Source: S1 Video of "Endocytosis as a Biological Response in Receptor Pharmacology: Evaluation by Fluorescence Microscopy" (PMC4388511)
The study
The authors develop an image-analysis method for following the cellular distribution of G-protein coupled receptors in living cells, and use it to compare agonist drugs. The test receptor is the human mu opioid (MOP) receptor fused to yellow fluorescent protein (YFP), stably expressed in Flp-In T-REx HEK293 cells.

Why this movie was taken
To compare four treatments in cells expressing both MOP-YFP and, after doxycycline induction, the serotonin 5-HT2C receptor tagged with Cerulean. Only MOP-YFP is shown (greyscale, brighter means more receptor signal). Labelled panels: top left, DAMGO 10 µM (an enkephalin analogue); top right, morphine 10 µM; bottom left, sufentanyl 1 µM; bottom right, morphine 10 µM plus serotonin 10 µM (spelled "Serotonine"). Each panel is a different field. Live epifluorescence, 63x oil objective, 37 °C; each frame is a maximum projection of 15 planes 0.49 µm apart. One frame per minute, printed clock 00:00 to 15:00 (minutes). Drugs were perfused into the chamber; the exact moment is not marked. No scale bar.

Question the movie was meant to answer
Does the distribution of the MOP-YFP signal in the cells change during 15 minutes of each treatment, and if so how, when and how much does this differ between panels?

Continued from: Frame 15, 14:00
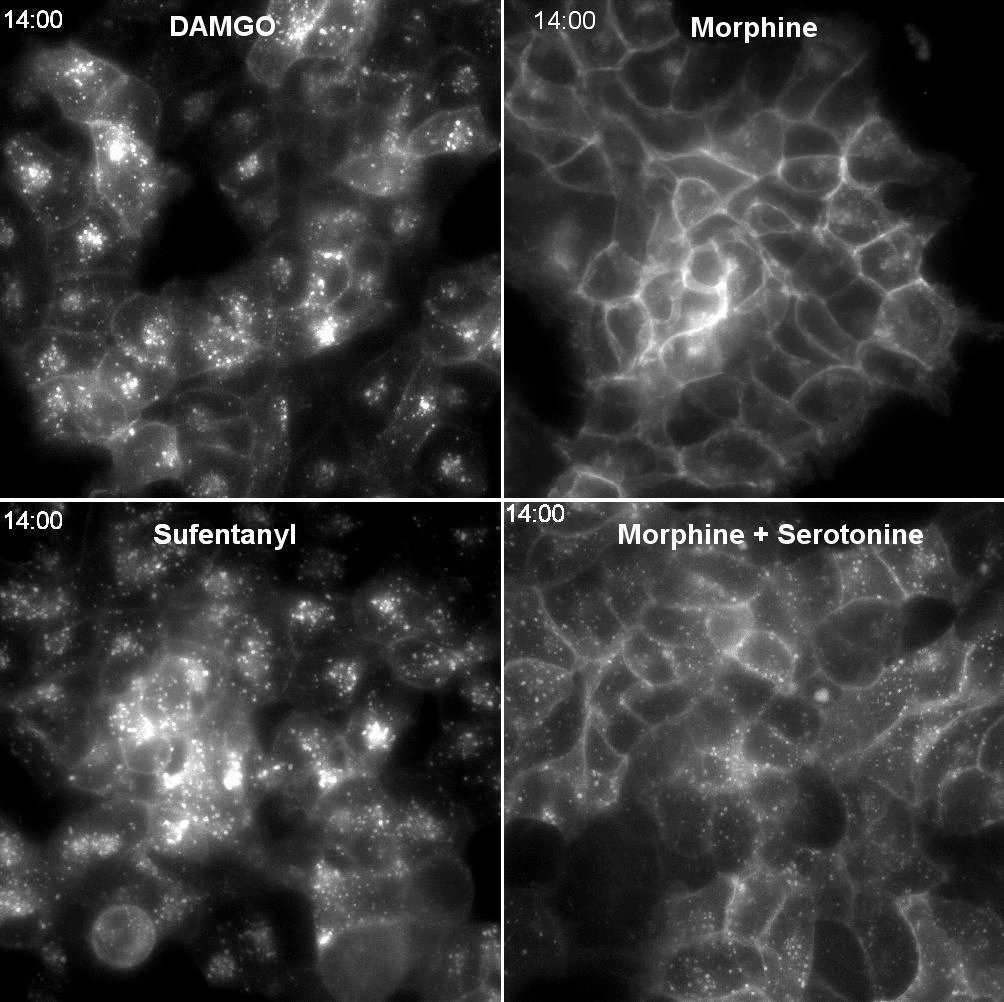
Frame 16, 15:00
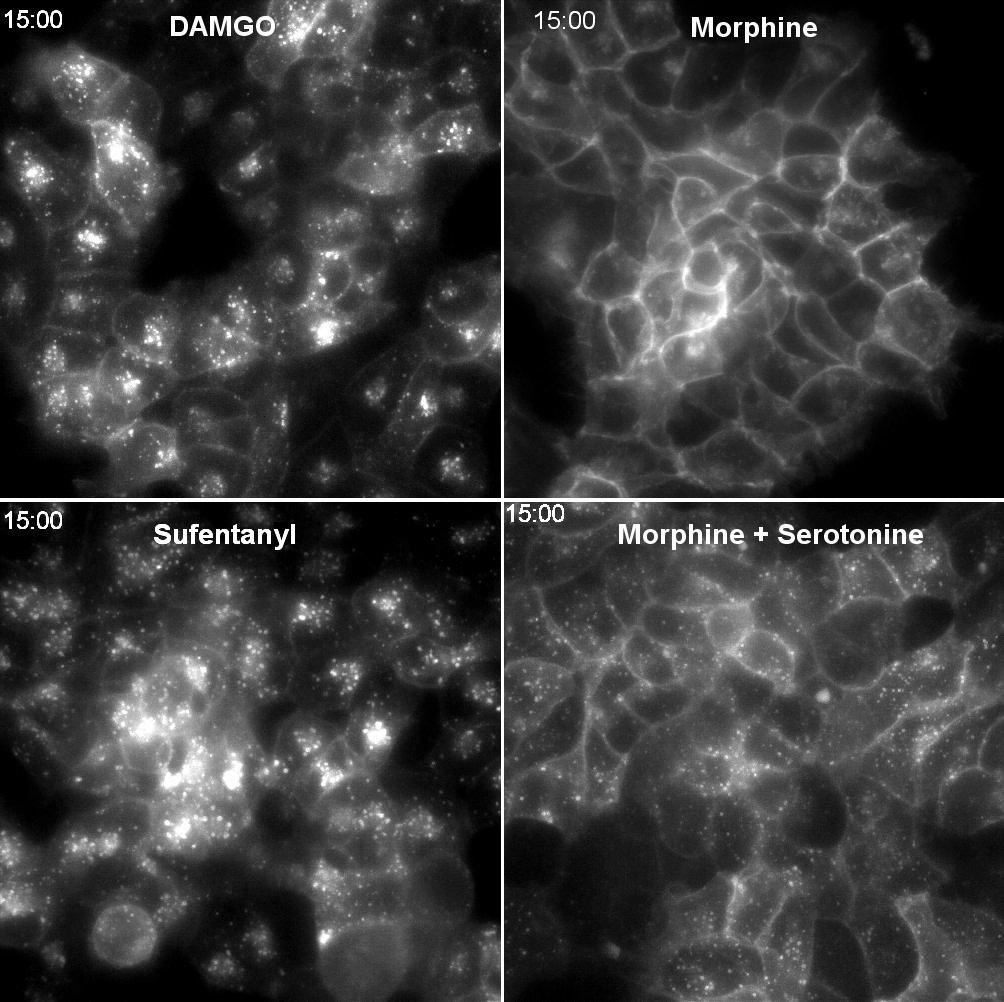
The cells end the movie in three distinct states of MOP trafficking, with little net change in the last minute. Under DAMGO and sufentanil, most resolvable receptor stays in perinuclear endosome clusters, whose positions barely change. The central sufentanil cells look brighter, but the haze around them brightens too, so this is not good evidence of further uptake.

Under morphine plus serotonin, puncta are as numerous and as bright as a minute earlier. Small groups stand out in the central cells, the spread cells and a cell near the upper edge, while many other puncta lie dispersed beside persistent borders: a later, partial internalization whose puncta number has levelled off. Morphine alone leaves MOP at the surface throughout, apart from a few faint dots in one edge cell; its outlines are dimmer than at the start, but so is the whole field, as bleaching would cause.

The contrast supports 5-HT2C signalling enabling morphine-driven endocytosis. In repeated experiments on these cells, endosome formation likewise stayed flat with morphine and rose with morphine plus serotonin, to a small fraction of the DAMGO response (PMC6373910). PKC's role is inferred, and without a serotonin-only field the movie cannot show that morphine is required.

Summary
MOP-YFP starts at the plasma membrane of these HEK293 cells, and the agonist determines how much of it is internalized. At 00:00 the receptor outlines cells in all four fields, with a few pre-existing bright spots. Under DAMGO, fine puncta appear around 03:00–04:00 as outlines begin to thin. Sufentanil cells follow about half a minute behind and match them in number of puncta by 08:00. From 08:00 to 12:00 the puncta in both fields coarsen and gather beside nuclei, then change little to 15:00. From other work, this fits GRK phosphorylation, β-arrestin binding and clathrin-mediated uptake, followed by endosome fusion and transport toward the cell centre; none of these molecules is imaged here. The plateau may be a balance between uptake and recycling. Morphine alone leaves MOP in continuous outlines throughout; they dim with the whole field, probably by bleaching, and only one edge cell gains a few faint dots. With serotonin added, puncta first rise at 05:00 and reach a steady number by about 12:00. They brighten until about 14:00 and begin to group only in the last two minutes, beside persistent borders. 5-HT2C signalling, possibly through PKC, probably promotes this partial internalization.

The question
Yes: MOP-YFP redistributes in three of the four treatments. DAMGO and sufentanil move much of the visible receptor from membrane to endosomes, starting at 03:00–04:00, half of the final number of puncta present by about 05:00, extensive by 08:00 and near plateau by 12:00. Morphine plus serotonin produces a later, partial shift: puncta first rise at 05:00, reach half their final number at about 07:00 and level off in number by about 12:00, while brightness and grouping change a little longer. Morphine alone produces no clear shift by 15:00. Repeated experiments in these cells gave the same division, with a flat response to morphine and a small one to morphine plus serotonin, but no significant difference in half-time between the responding drugs (PMC6373910). The two-minute delay seen here may therefore belong to this recording. The movie answers the descriptive question clearly, best at 00:00, 04:00, 08:00 and 15:00. It answers timing and amount only partly: drug arrival is unmarked, each treatment has one field, haze and bleaching prevent estimating the internalized fraction from the outlines, and there is no serotonin-only field.

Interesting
1. Under morphine plus serotonin, endosomes stay dispersed for about eight minutes after puncta first rise and begin to group only at 13:00–15:00, whereas DAMGO puncta group increasingly from about four minutes after theirs appear. Endosomal transport or sorting could differ, or too little receptor may have entered. Confidence: moderate for the pattern, low for the cause. Test: Rab5 and Rab11 markers with fast confocal tracking, plus a lower DAMGO dose.

2. A rounded cell in the sufentanil field responds late: it stays almost free of puncta until about 07:00, when its neighbours are already full of them, then slowly gains a modest number up to 15:00. It may be mitotic, dying or poorly endocytic, although haze could hide early puncta. Confidence: moderate that it is delayed, low on why. Test: DNA and viability stains, with transferrin uptake.

3. Under morphine plus serotonin, cell borders bend and shift about twice as far as in the other fields in the first minute and settle by 03:00–04:00, before puncta appear. Gq–calcium or RhoA-driven contraction could explain this, as could motility, perfusion or focus. Confidence: moderate for the pattern, low for the cause. Test: serotonin alone, vehicle perfusion, calcium imaging, and Gq or ROCK inhibition.

